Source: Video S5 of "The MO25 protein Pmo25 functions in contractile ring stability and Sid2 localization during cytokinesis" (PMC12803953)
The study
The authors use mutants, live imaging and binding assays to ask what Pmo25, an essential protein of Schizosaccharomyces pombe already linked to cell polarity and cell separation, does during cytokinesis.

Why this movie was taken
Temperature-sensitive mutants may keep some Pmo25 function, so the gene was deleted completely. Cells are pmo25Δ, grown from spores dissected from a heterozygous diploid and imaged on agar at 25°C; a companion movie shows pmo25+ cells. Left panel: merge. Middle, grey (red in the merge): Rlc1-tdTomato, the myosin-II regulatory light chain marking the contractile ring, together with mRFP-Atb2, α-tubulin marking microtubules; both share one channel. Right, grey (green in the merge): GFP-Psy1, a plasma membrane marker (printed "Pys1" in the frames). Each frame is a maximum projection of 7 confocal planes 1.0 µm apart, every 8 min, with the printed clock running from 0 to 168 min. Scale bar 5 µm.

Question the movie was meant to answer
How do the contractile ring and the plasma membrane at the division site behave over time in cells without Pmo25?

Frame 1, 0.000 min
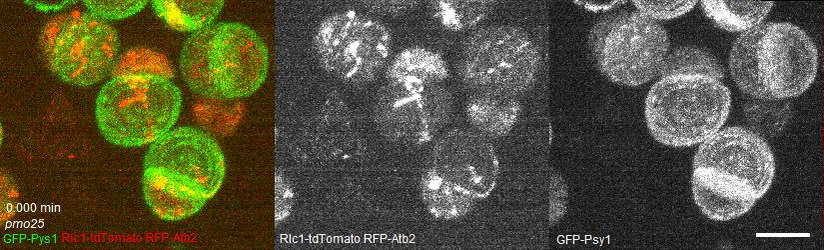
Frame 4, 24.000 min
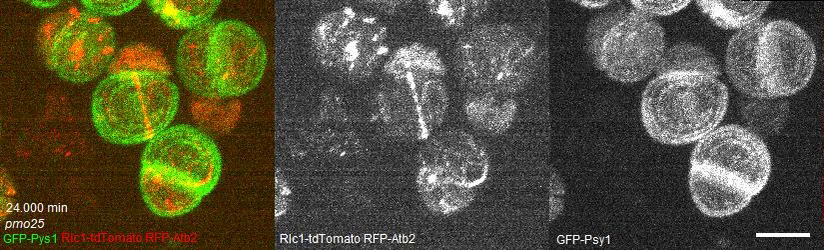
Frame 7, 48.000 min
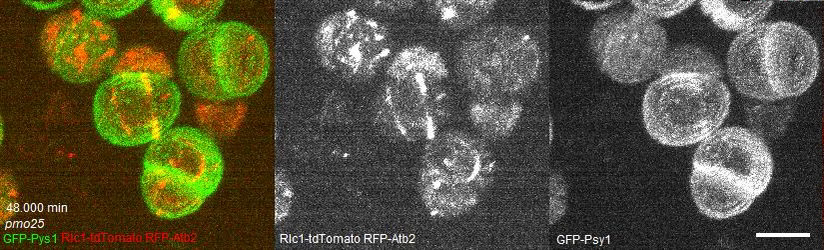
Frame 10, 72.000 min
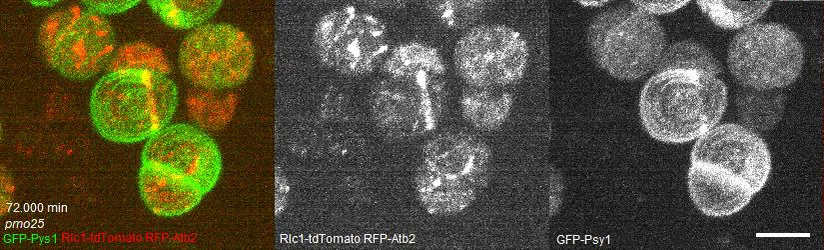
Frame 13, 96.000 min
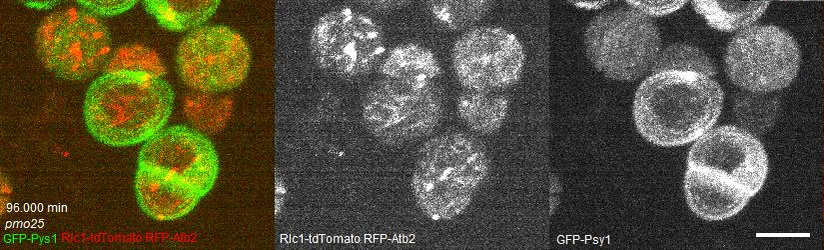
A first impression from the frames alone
Two rings at very different stages of constriction break up at about the same time after what look like simultaneous mitoses, as if ring lifetime were timed rather than ended by closure. Seen: the middle cell's spindle is long at 8 min and gone by 16 min. A thin straight line in the lowest cell's upper compartment is also present at 8 min and gone by 16 min. The middle ring then barely shortens, while the other moves inward with a membrane crescent behind it. Yet both dim and fragment within about 80-96 min, as interphase-like filaments fill the cells. Inference: if both cells left mitosis together, constriction rate differs widely while ring lifetime after anaphase does not. A cell-cycle timer, such as the end of septation-network signalling or re-entry into interphase, could dismantle rings that are too slow. Mechanical failure would not predict matching times. A shared stress such as light dose, and chance with only two rings, are the main alternatives. The second spindle is tentative because both markers share a channel.

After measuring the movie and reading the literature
Two slow division rings fail before closing
In two neighbouring yeast cells without Pmo25, both division rings broke up before closing, within one to three frames of each other, but with only one certain mitosis and shifting focus this cannot show that a cell-cycle clock ends them.

The tests a timer needs could not be run here: many rings timed against anaphase and diameter, and a reporter or manipulation of septation-network (SIN) signalling. The cause is therefore untested.

Fission yeast divides with a contractile ring that normally closes soon after the spindle breaks. The first reader saw two pmo25Δ rings break up together and proposed that a clock rather than closure ends them.

The break-up is real in 2 of 2 rings. The middle cell has a clear spindle at 8 min, lost by 16 min. Its ring stays about 6 µm across through 64 min, shortens to 5.3 µm at 72, bends at 80 and is largely gone by 96 min. The lower ring is still a large connected structure at 88 min, its brightest since 32 min, and is in pieces at 96-104. The events are 8-24 min apart and the rings do not dim in step. In pmo25+ cells, two rings followed from spindle stage close in roughly 40-48 min (read by eye).

Three details change the story. First, the lower ring's membrane crescent reaches 2.2 µm by 56 min and hardly changes through 112 min, leaving an open hole. It had stopped advancing long before it broke. Second, the gap in the middle ring at 40-64 min follows how much of the cell the focal stack covers (Spearman 0.77) and fills again at 72 min, so it is probably a focus effect. Third, the second spindle is unproven. The thin 8 min line exceeds blank noise but not later lines in that compartment. Its direction roughly suits the tilted ring's axis, but the earlier rod points elsewhere; I put a spindle at 55-60%.

If both mitoses ended between 8 and 16 min, break-up followed after 64-80 and 72-96 min. These ranges overlap, which favours a timer, but two rings cannot separate it from coincidence. The temperature-sensitive pmo25 movies show neighbouring rings failing at different times, though their anaphase times are unknown. Shared stress is plausible: one neighbour changes abruptly by 56 min and the middle cell has collapsed by 120 min. Mechanical failure could also give similar times in defective rings of similar age.

The source paper already reports collapse of about 25% of pmo25Δ rings, slow constriction, reduced Sid2 at the division site in pmo25-35, and possible SIN or checkpoint causes. Earlier work links ring maintenance to SIN activity and its prolongation. Only a fixed ring lifetime in pmo25Δ was not found in print in the passages and searches here. I judge this a new example of known ring failure, with a weakly supported timing hypothesis.

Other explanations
1. SIN signalling ends, or interphase begins, and rings still open are dismantled: about 20%. For: SIN loss makes rings collapse around the end of mitosis; prolonged SIN keeps perturbed rings repaired; Sid2 at the division site is reduced in pmo25-35; filaments are prominent in the middle cell at 88-104 min. Against: no SIN marker here; filament-like arcs are already present at 16-56 min in the middle cell, so the interphase transition cannot be dated; other mutant rings fail asynchronously (anaphase times unknown).
2. Shared stress, light dose or death: about 15%. For: the upper-right cell loses its membrane pattern between 48 and 56 min, and the middle cell has collapsed by 120 min, 24-40 min after its ring fails (supplied frames). Against: the lowest cell survives and separates at its old septum at 136 min; pmo25+ cells, also imaged every 8 min, close their rings. That control does not exclude greater light sensitivity in the mutant.
3. Focus drift alone mimics break-up: about 5%. For: it explains the middle ring's earlier gap and worsens again at 96 min. Against: the ring's end disappears and its shape bends by 80-88 min, when the coverage ratio (0.52, 0.41) is still above that at 56-64 min; the lower ring fragments.

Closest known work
Nearest opened: PMC1855991. It states that low LatA prolongs SIN activity through Clp1 and keeps rings repaired, and that clp1Δ cells fail cytokinesis because they cannot prolong SIN. Same idea: signalling duration limits how long a slow ring is kept. Differs: drug and genes, no Pmo25, no timing of rings against diameter. Left as new: only an untested fixed ring lifetime in pmo25Δ, from 2 rings.
PMC12803953 (source, opened): same movie and premature ring collapse, with SIN and checkpoint raised as causes; no lifetime timing.
PMC2213707 (opened): excess Nuc2 weakens SIN; Rlc1 rings assemble, then collapse in late anaphase/end of mitosis without constricting. Same outcome, earlier relative to mitosis, no Pmo25.
PMC5068959 (abstract opening only): LatA response needs Clp1 and Rad24, with continuous ring repair.
PMC7661037 (abstract opening only): cell-wall stress delays constriction onset but not rate; different step.
PMC12132425 (preprint of the source, abstract opening only).
PMC10890238 (passages opened): review; the passages found did not address the question.

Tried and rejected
Tested whether the middle ring's mid-gap at 40-64 min was early fragmentation: it tracks the focal coverage index, so rejected. Line detector on the second spindle: above blank areas but not above later lines in the same compartment, so undecided; a search box near the ring was useless because it picked up the ring. A claim that both rings were fully stalled was dropped: the middle ring shortens by about 0.7 µm between 64 and 72 min. Ellipse fits after 40 min were unstable and not used. Crescent widths before 24 min and at 120 min or later not used. Saturation count and background decline slowly, with no jump at 80-96 min. One script failed with a syntax error.

